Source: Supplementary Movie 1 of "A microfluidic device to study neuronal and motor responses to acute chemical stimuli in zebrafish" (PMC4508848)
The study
The authors build an open-ended microfluidic chip that delivers chemical stimuli to the face of a zebrafish larva held in agarose, for use with two-photon calcium imaging and tail filming.

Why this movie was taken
It is part of the flow characterization of the chip. A 9 d.p.f. larva lies in agarose on a slider with an array of tiny holes, its head facing the delivery channel. Channel 1 (left) holds dye and channel 2 (right) water; buffer flows continuously around the face. The valve is opened once, for 100 ms. Filmed at 1 kHz in grayscale under infrared light; the infrared-absorbing dye looks dark. No neuronal activity is shown. Left: overview, scale bar 500 µm. Lower right: close-up of the space between channel outlet and face, scale bar 125 µm. Upper right: clock in ms, starting at -50, with counters for valve opening (red) and presentation time (yellow). Slow motion 80x; a credits screen ends the file.

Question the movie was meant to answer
Where does the dye solution go when the valve is switched, and when, if at all, is it in contact with the larva's face?

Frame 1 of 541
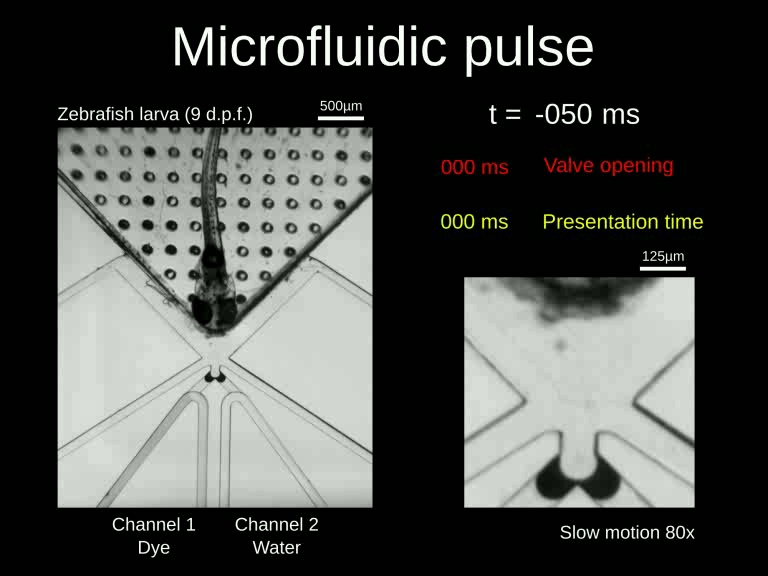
The larva is held still with its face turned toward the stimulus outlet, so that a chemical can reach its facial sense organs at a known moment. At 9 d.p.f., as known from other work, zebrafish carry olfactory pits on the snout, taste buds around the mouth, and trigeminal endings and solitary chemosensory cells in the skin. Lateral-line neuromasts on the head also sense water movement, so steady buffer flow should keep the mechanical background constant while the chemistry changes. Here the pigmented eyes lie just behind the slider's tip, and the trunk runs back over the perforated floor.

The experiment asks whether one 100 ms valve opening carries dye across the short gap to the face, when it arrives, and how quickly buffer clears it. The dye marks fluid position only; it says nothing about whether the receptors respond.

The animal is now in its pre-stimulus state. The clock reads -50 ms, both counters are at zero, and dye darkens channel 1 while the gap before the face stays clear, so there is no visible sign of contact. The dark bodies flanking the outlet appear on both the dye and water sides, so they are probably trapped air or fixed structure rather than escaping dye.

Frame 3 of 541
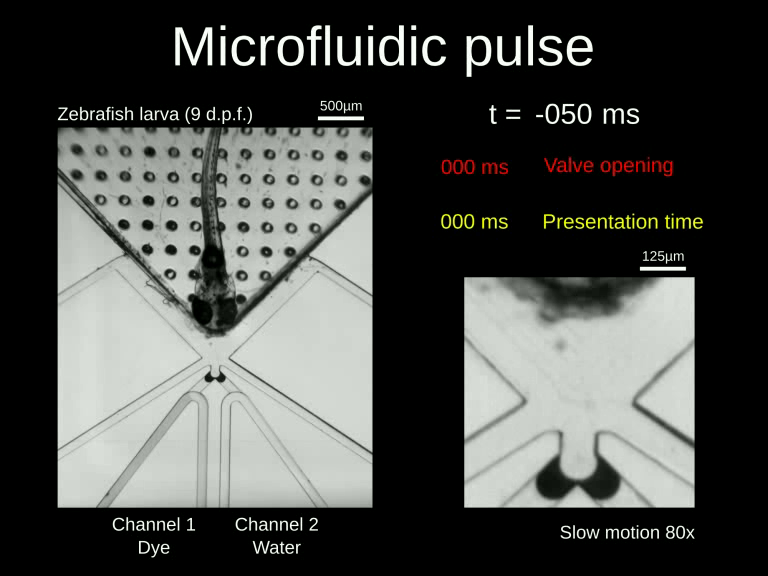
The larva is still in its pre-stimulus state: the gap between outlet and face stays clear, dye remains visible only in channel 1, and the valve and presentation counters both read zero. The clock also still reads -50 ms, although 80x slow motion should already have moved it on, so the opening picture is probably a held still. The unchanged posture of the head and trunk therefore says nothing yet about whether the animal is at rest, and the steady picture cannot test how stable the buffer flow is. What it does give is the dye-free reference against which any later darkening at the face can be judged.

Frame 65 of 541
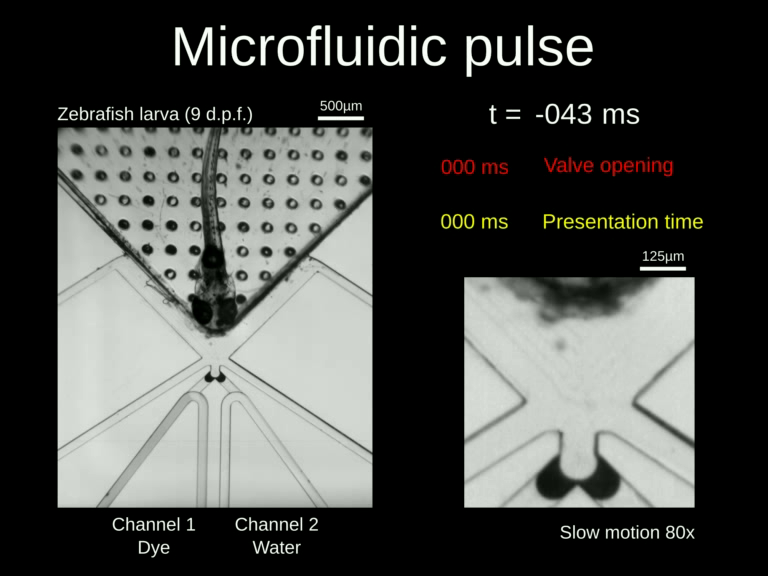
The larva is still unstimulated, but this is now a true baseline, because the clock has started to run and reads -43 ms with both counters at zero. Over these 7 ms no dye darkens the gap or the face, and it stays confined to channel 1, so there is no visible leak toward the facial skin and snout before the valve opens.

Channel 1 itself hints at what holds the dye back. Dye arrives undiluted along the outer arm but is only about half as dark in the inner arm, just past the side passage that leads to the outlet. Clear fluid is therefore probably entering from the outlet side and draining away with the dye, a backward flow that would keep the stimulus off the animal at rest. The buffer in front of the face is too clear to track, and a small speck in the gap stays put, so it is probably stuck to a surface.

The head and visible trunk hold their position, but in other work a single larval tail beat takes some tens of milliseconds, so 7 ms is too short to call the animal at rest.

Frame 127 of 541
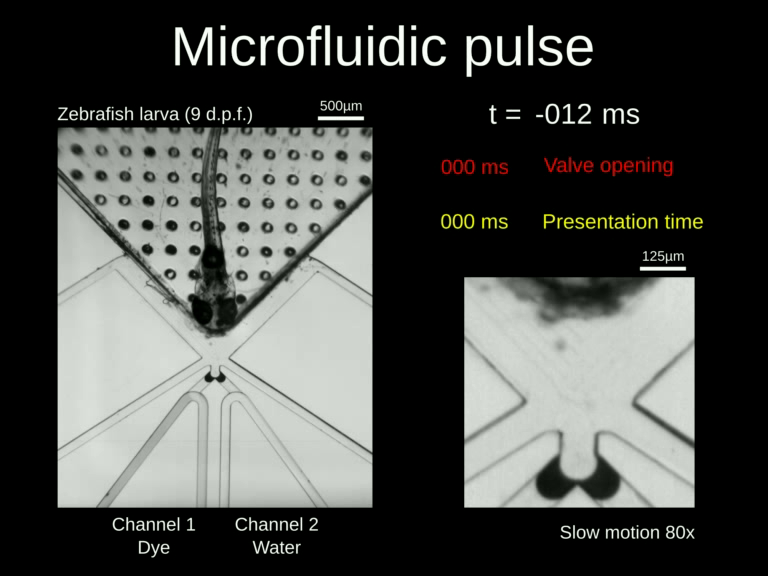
The larva remains unstimulated, with the clock at -12 ms and both counters still at zero. Dye stays in channel 1, and the gap and the face edge look the same throughout these 31 ms. A small dye molecule would need tens of seconds or more to diffuse across this gap of about 0.3 mm, so a few tens of milliseconds could only reveal a leak carried by flow. The gap was already clear when filming began, which suggests that any slow seepage is probably swept away by the buffer before it reaches the facial skin.

The head and visible trunk do not bend. The baseline now spans 38 ms, about the length of a single larval tail beat as known from other work, so the animal is probably not swimming. However, agarose may restrain the trunk and the tail tip is out of view, so this is weak evidence about its motor state.

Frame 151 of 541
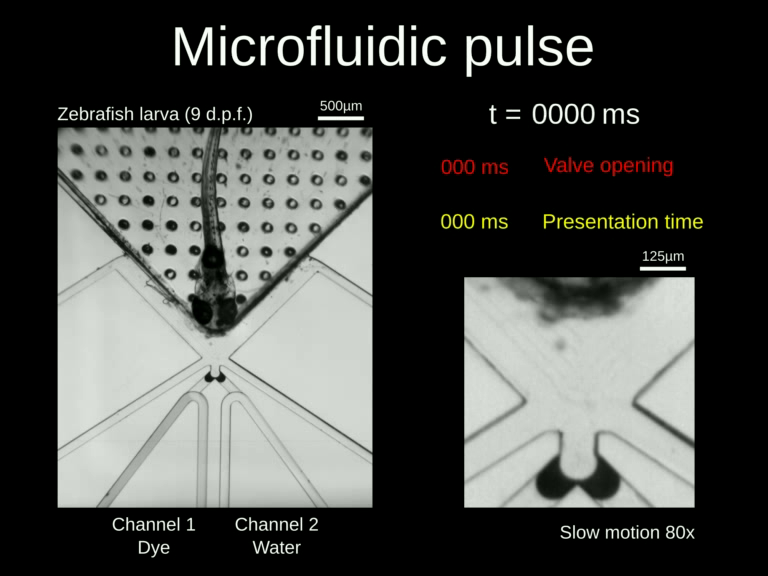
The larva reaches time zero, when the valve is due to open, still bathed only in clear buffer. Over the last 12 ms no dye leaves channel 1, the face edge and the gap in front of it do not darken, and the visible head and trunk keep their posture. The valve counter still reads zero, so any opening is only beginning.

The full 50 ms baseline is therefore free of visible dye contact, and any later darkening at the face can be attributed to the valve. From here two delays matter: valve and fluid lag before dye touches the skin, then the animal's own sensory and motor latency. A behavioural response timed from the valve command would mix the two, which is probably why presentation time has its own counter.

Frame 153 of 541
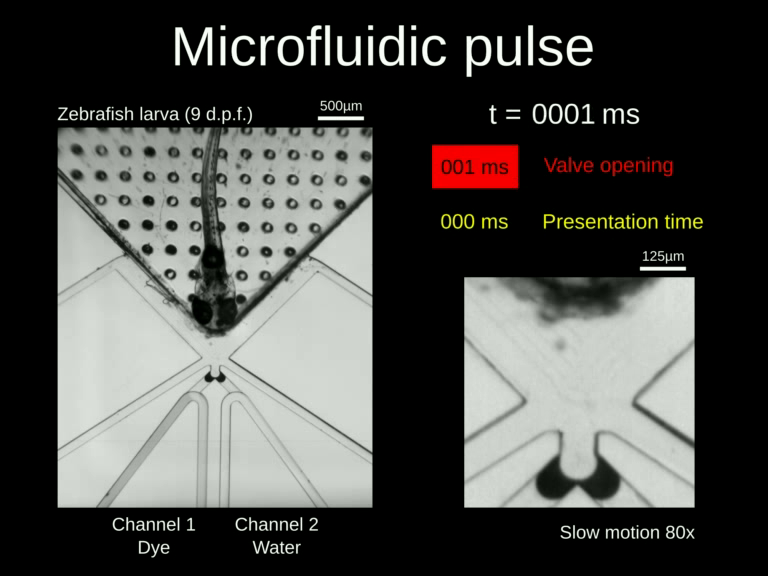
The larva is still chemically unstimulated, although the valve has now been open for 1 ms. The valve counter has started while presentation time stays at zero, and no dye has left channel 1 to darken the gap or the facial edge. Valve opening therefore does not yet mean contact: the valve and the fluid behind it probably need time to respond before dye can cross to the skin.

A second stimulus could in principle arrive earlier, since a pressure jolt from the valve would travel through the liquid far faster than dye and might excite neuromasts or the inner ear. The head and the speck in front of it do not shift, so no jolt large enough to displace them is visible. The animal's stillness cannot exclude a smaller one, because in other work even the fastest larval escapes begin several milliseconds after the stimulus.

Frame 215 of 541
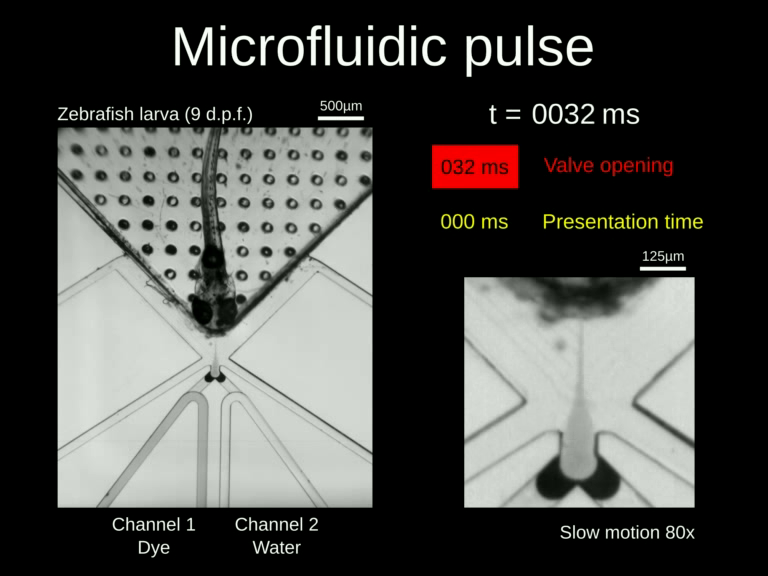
The larva's face is now on the verge of chemical contact: a thin thread of dye has crossed the gap to the edge of the dark mass at the snout. Presentation time still reads zero, so either the authors do not count this wisp as presentation or it has not quite touched. Agarose at that edge could also separate dye from skin.

Most of the delay lies upstream. Nothing visible changes for about 16 ms; then the diluted inner arm of channel 1 fills with full-strength dye, the side passage darkens from about 23 ms and dye enters the outlet at about 25 ms. This order suggests that the valve first stops clear fluid from pushing back into channel 1 and then drives dye outward. Dye leaves the outlet mouth at about 27 ms and crosses some 0.3 mm by 32 ms, roughly 60 mm/s, which is flow and not diffusion. The taper probably reflects a stream squeezed by surrounding buffer, so the first exposure would be narrow and near the midline.

The visible head and trunk show no movement. The dark bodies flanking the outlet are far darker than the emerging dye and keep their shape, supporting trapped air or fixed structure.

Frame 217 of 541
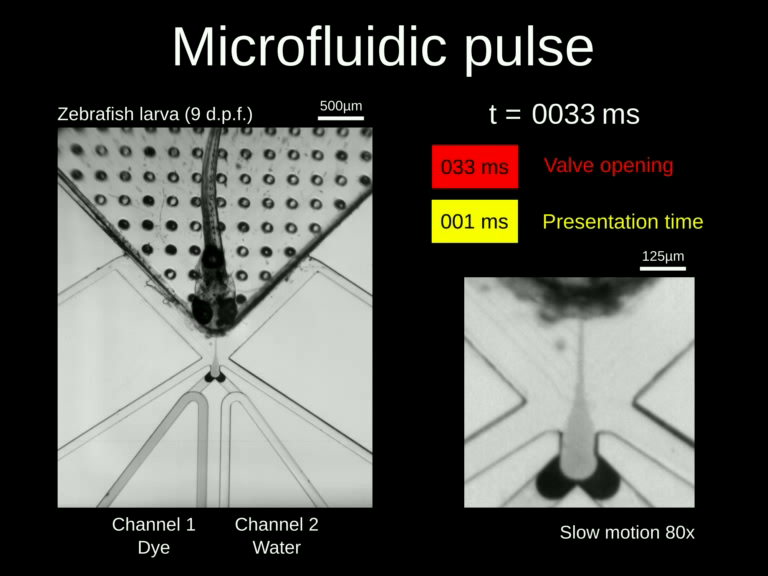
The larva now enters its chemical exposure: the presentation counter starts at 33 ms, with the dye thread meeting the dark edge at the snout and nearly twice as dark as 1 ms earlier. The zero reading at 32 ms therefore probably reflects the authors' criterion, which a first wisp did not meet, and valve opening leads presentation by about 32 ms. The counter is the authors' annotation, so it does not independently prove that dye touches skin.

The stream is only about 15 µm wide where it lands, and no dye is yet visible spreading along the face. The paired olfactory pits, which lie to either side of the midline, may thus still be in buffer. In 1 ms a small molecule diffuses only about 1 µm, so any agarose or mucus would further delay receptor exposure.

The head and visible trunk stay still, as expected, since chemosensory transduction generally takes longer than this.

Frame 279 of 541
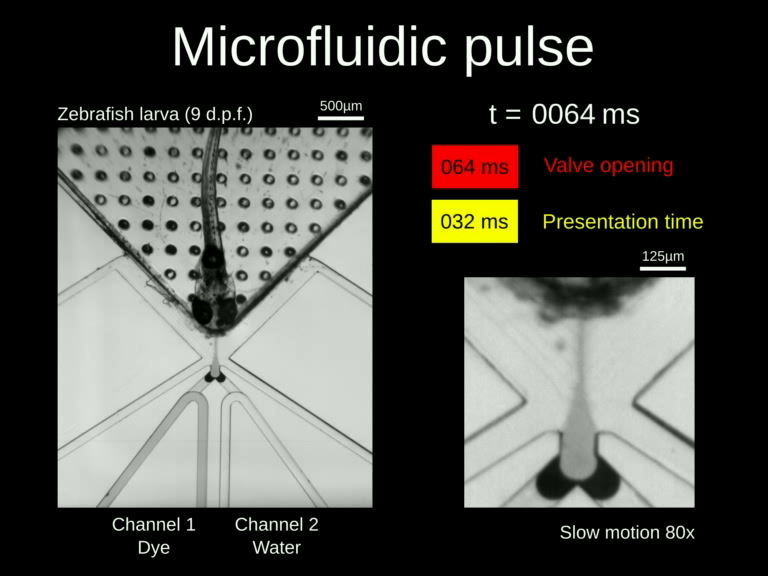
The larva's face is now in sustained chemical exposure: the dye stream stays in contact with the snout edge through 32 ms of presentation. Its core reaches about four-fifths of its present darkness within 10 ms and then deepens slowly, while the stream keeps widening, from about 15 µm at arrival to about 25 µm at 10 ms and 33 µm now. The stimulus therefore rises fast at the midline but goes on growing in area. At the speed estimated earlier, fluid in the thread is replaced about every 5 ms, allowing only a few micrometres of diffusion. The broadening therefore probably comes from flow, as the outlet reaches full speed and slower layers near floor and roof catch up.

No dark film builds up along the face, so buffer probably carries arriving dye away, too thin or dilute to see. The receptors nearest the midline would get the strongest dose; exposure of the lateral olfactory pits remains unproven.

The visible head and trunk hold their posture. Dye is not necessarily an effective stimulus, and chemically evoked movements often take longer, so this stillness does not test chemosensation.

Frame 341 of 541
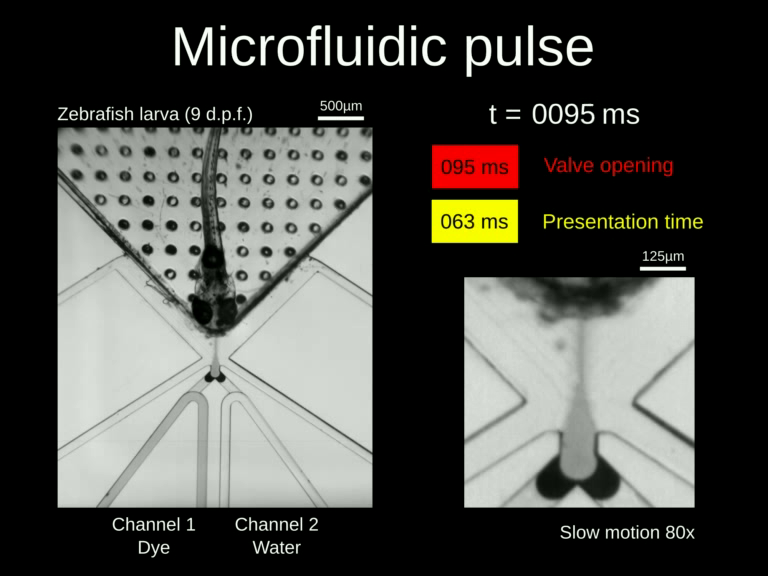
The larva remains under a steady chemical exposure: from 32 to 63 ms of presentation the dye stream meets the snout edge at the same landing point and with almost the same core darkness, widening only slightly, from about 33 to 37 µm. Outflow and surrounding buffer flow are therefore probably near balance. A very faint skirt, less than a tenth as dark as the core, now extends several tens of micrometres to each side at the snout, probably dye turned aside into slow layers. Skin beyond the core may thus receive a weak dose, but exposure of the lateral olfactory pits remains unproven.

A steady stream still does not give receptors a steady dose. A small molecule diffuses roughly 8 µm in 63 ms, so beneath still mucus or agarose of that thickness the concentration would probably still be rising.

The visible head and trunk keep their posture. In vertebrate olfactory neurons, transduction alone can take tens to hundreds of milliseconds, so even an effective odour might not have produced movement yet. The valve, at 95 ms, is near its planned closure, which will test whether contact outlasts it by a similar fluid lag.

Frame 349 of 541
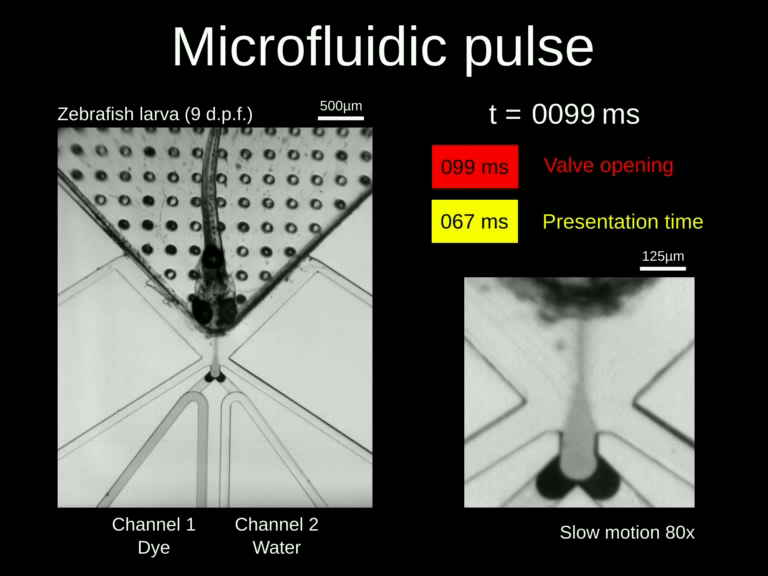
The larva's face stays under the same steady chemical exposure as the valve reaches the last millisecond of its planned opening. Over these 4 ms the dye stream keeps essentially the same width, darkness and landing point at the snout edge, the faint skirt beside it does not visibly grow, and the visible head and trunk hold their posture. This is the reference against which washout can be judged.

With valve opening at 99 ms and presentation at 67 ms, about a third of the command has passed without counted contact. How long the receptors are exposed in total therefore depends on the closing lag: if it matches the opening lag of about 32 ms, the face would receive roughly 100 ms of dye, only shifted later. A shorter or longer lag would change the dose, so the valve setting alone cannot define the stimulus the animal gets.

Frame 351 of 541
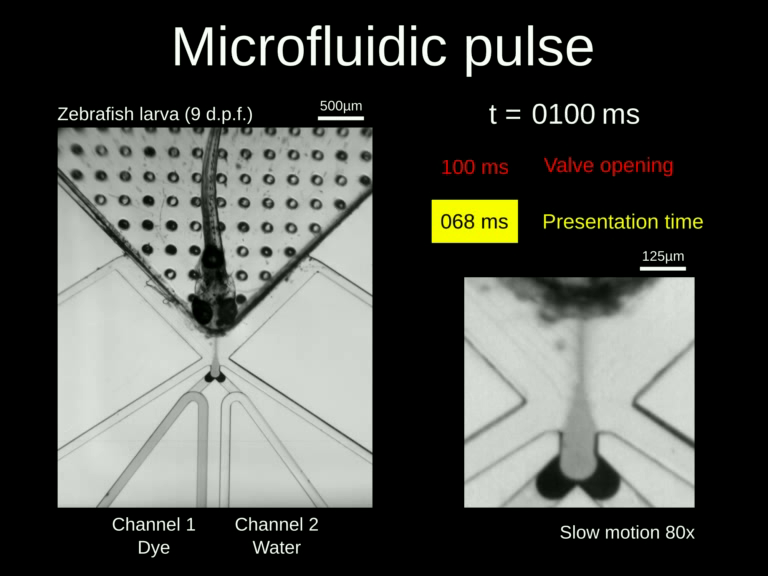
Dye is still arriving at the larva's snout edge although the command to the valve has just ended. The valve counter stops at 100 ms and its highlight goes out, while presentation runs on at 68 ms and the stream keeps the same width and darkness as 1 ms earlier. The end of the command is therefore not the end of the stimulus, just as its start was not the beginning.

What follows can show where the delay lies. At the speed estimated earlier, dye already in the gap would pass the face within about 5 ms. If contact lasts much longer, fluid must still be leaving the outlet, probably because the valve closes slowly or pressure in the supply line takes time to fall.

The visible head and trunk do not shift, so no large mechanical jolt accompanies the switch, though 1 ms is too short to judge any response by the animal.

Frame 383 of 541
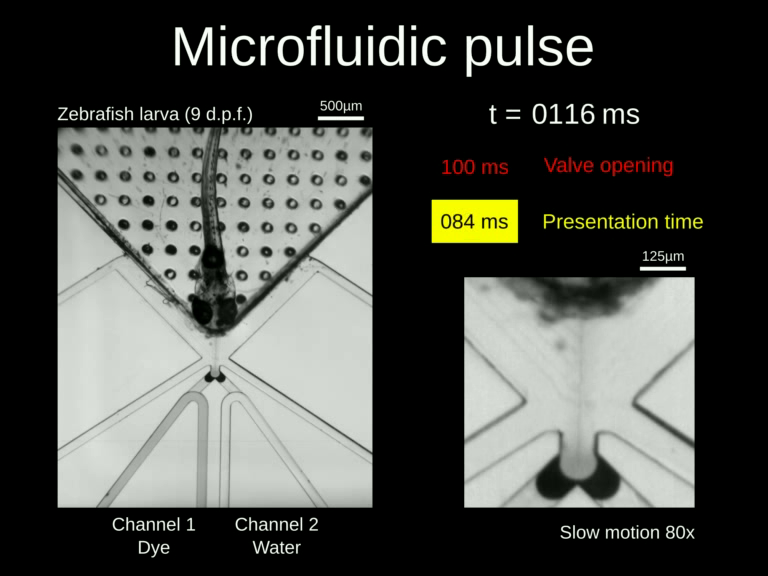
The larva's exposure is now ending: the dye supply collapses, and what remains at the snout edge has fallen to roughly three-fifths of its plateau darkness while spreading slightly. The stream holds its plateau until about 108 ms, so dye was still leaving the outlet well after the command, as expected if the valve or line pressure lags. By 111 ms the cone has shortened, by 114 ms it has withdrawn to the outlet mouth, and by 116 ms the dye front is retreating inside. A retreating front means the flow has reversed and buffer is pushing back into the outlet, which would help prevent stray dosing later.

This shutdown begins roughly 9 ms after the command, sooner than the 25 ms that dye needed to enter the outlet. Exposure will therefore probably fall short of the 100 ms suggested by equal lags, although the counter still runs at 84 ms. Dye near the snout fades more slowly than the supply at the outlet, so the face receives a falling tail, and molecules already in mucus or agarose could outlast it.

The visible head and trunk stay still.

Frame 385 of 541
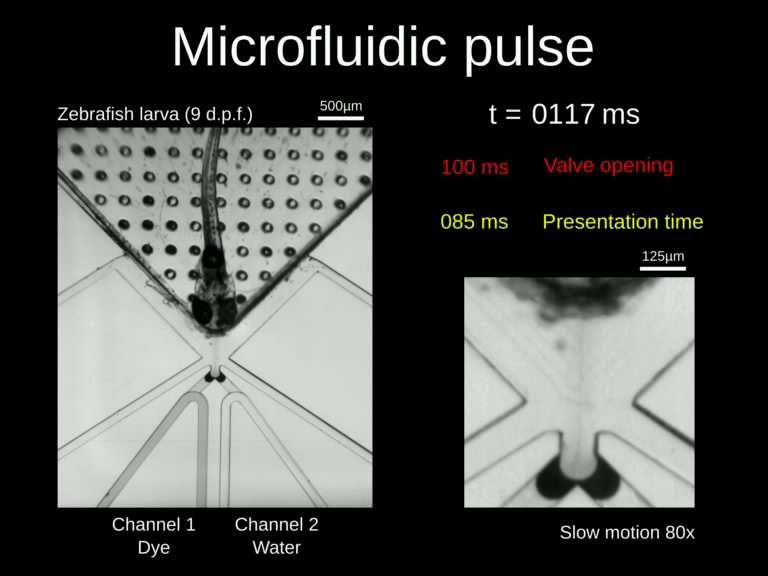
The larva's counted exposure ends here: the presentation counter stops at 85 ms and its highlight goes out at 117 ms, 17 ms after the valve command ended. Because the closing lag is about half the 32 ms opening lag, the counted pulse is about 15% shorter than commanded, confirming that the two lags do not cancel.

For the animal, the end is much less sharp than the counter. Dye at the snout edge lost about a quarter of its darkness over this last millisecond and is now near half its plateau level. It was also near half when counting began, so the authors probably count the time that dye exceeds roughly half strength; the 85 ms is then a half-height duration and not the total time with dye present. The remaining dye is broadening as it fades, as expected if it sits in slow layers near the floor or roof, where buffer takes longer to clear it. Receptors near the midline may therefore still receive a falling dose, and any molecules held in mucus or agarose would leave later still.

The visible head and trunk stay still, so no movement accompanies the end of the stimulus.

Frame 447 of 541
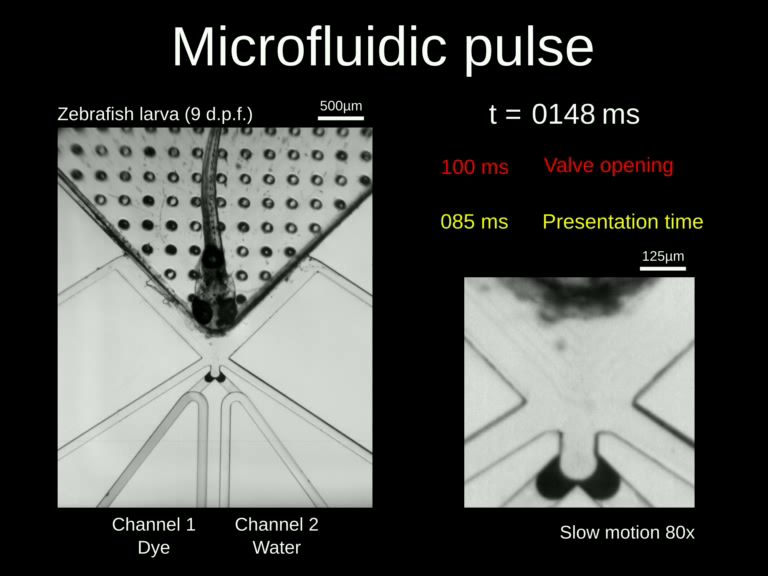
The larva's face is mostly back in clear buffer, although a weak dye residue outlasts the pulse. The sharp thread left at 117 ms fades by about 123–128 ms into a broad, pale band that fans out toward the snout to roughly 110–130 µm across. It holds about a fifth of the plateau darkness at 128 ms and still about an eighth at 148 ms. Dye in slow layers near the floor and roof, or adsorbed to surfaces, would probably clear this slowly, so receptors over a wider patch of skin may get a low, falling dose. The movie does not show at what depth this dye lies.

The fluid upstream returns toward rest by flowing backward. The outlet clears first, then the side passage from about 118 ms, and from about 121 ms the inner arm of channel 1 pales again as buffer enters and drains with the dye. The undiluted outer arm stays dark, and no second stream emerges that would stimulate the animal twice.

Molecules that diffused into mucus or agarose during the pulse would also need time to leave, about 100 ms for a still layer 10 µm thick but much less for a film of a few micrometres. The visible head and trunk remain still 115 ms after counted contact began. This is still early for many chemically evoked movements, and the tail tip is out of view.

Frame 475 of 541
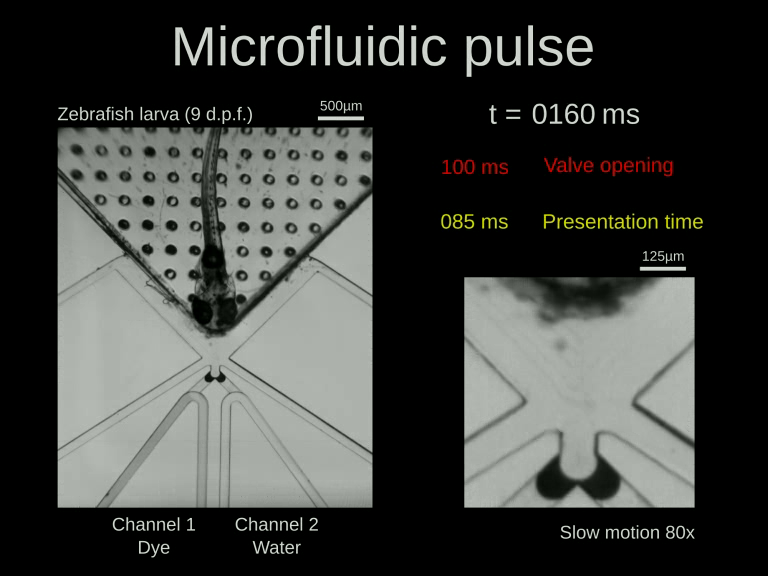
The larva's surroundings settle further from 148 to 160 ms without any new event. No second dye stream enters the outlet or gap, the pale residue before the snout goes on fading to about a tenth of the plateau darkness, and the inner arm of channel 1 keeps lightening toward its resting dilution. The clock then stops, and the final dimming affects the lettering as well as the animal, so it is a fade-out and not a second arrival of dye. Washout is therefore well advanced but not complete when filming ends.

Taken together, one 100 ms command gave a single dye pulse at the snout edge, counted from 33 to 117 ms, focused near the midline and then largely washed away. The movie does not show whether dye reached the olfactory pits or any receptor.

The visible head and trunk remain still 127 ms after counted contact began. In the same study's behavioural movie, larval tails move about 500 ms after a citric acid pulse begins, so filming here ends too early to rule out a chemically evoked movement, and this dye may not be a stimulus at all. Testing that would need longer tail filming or calcium imaging, timed from contact and not from the valve command.

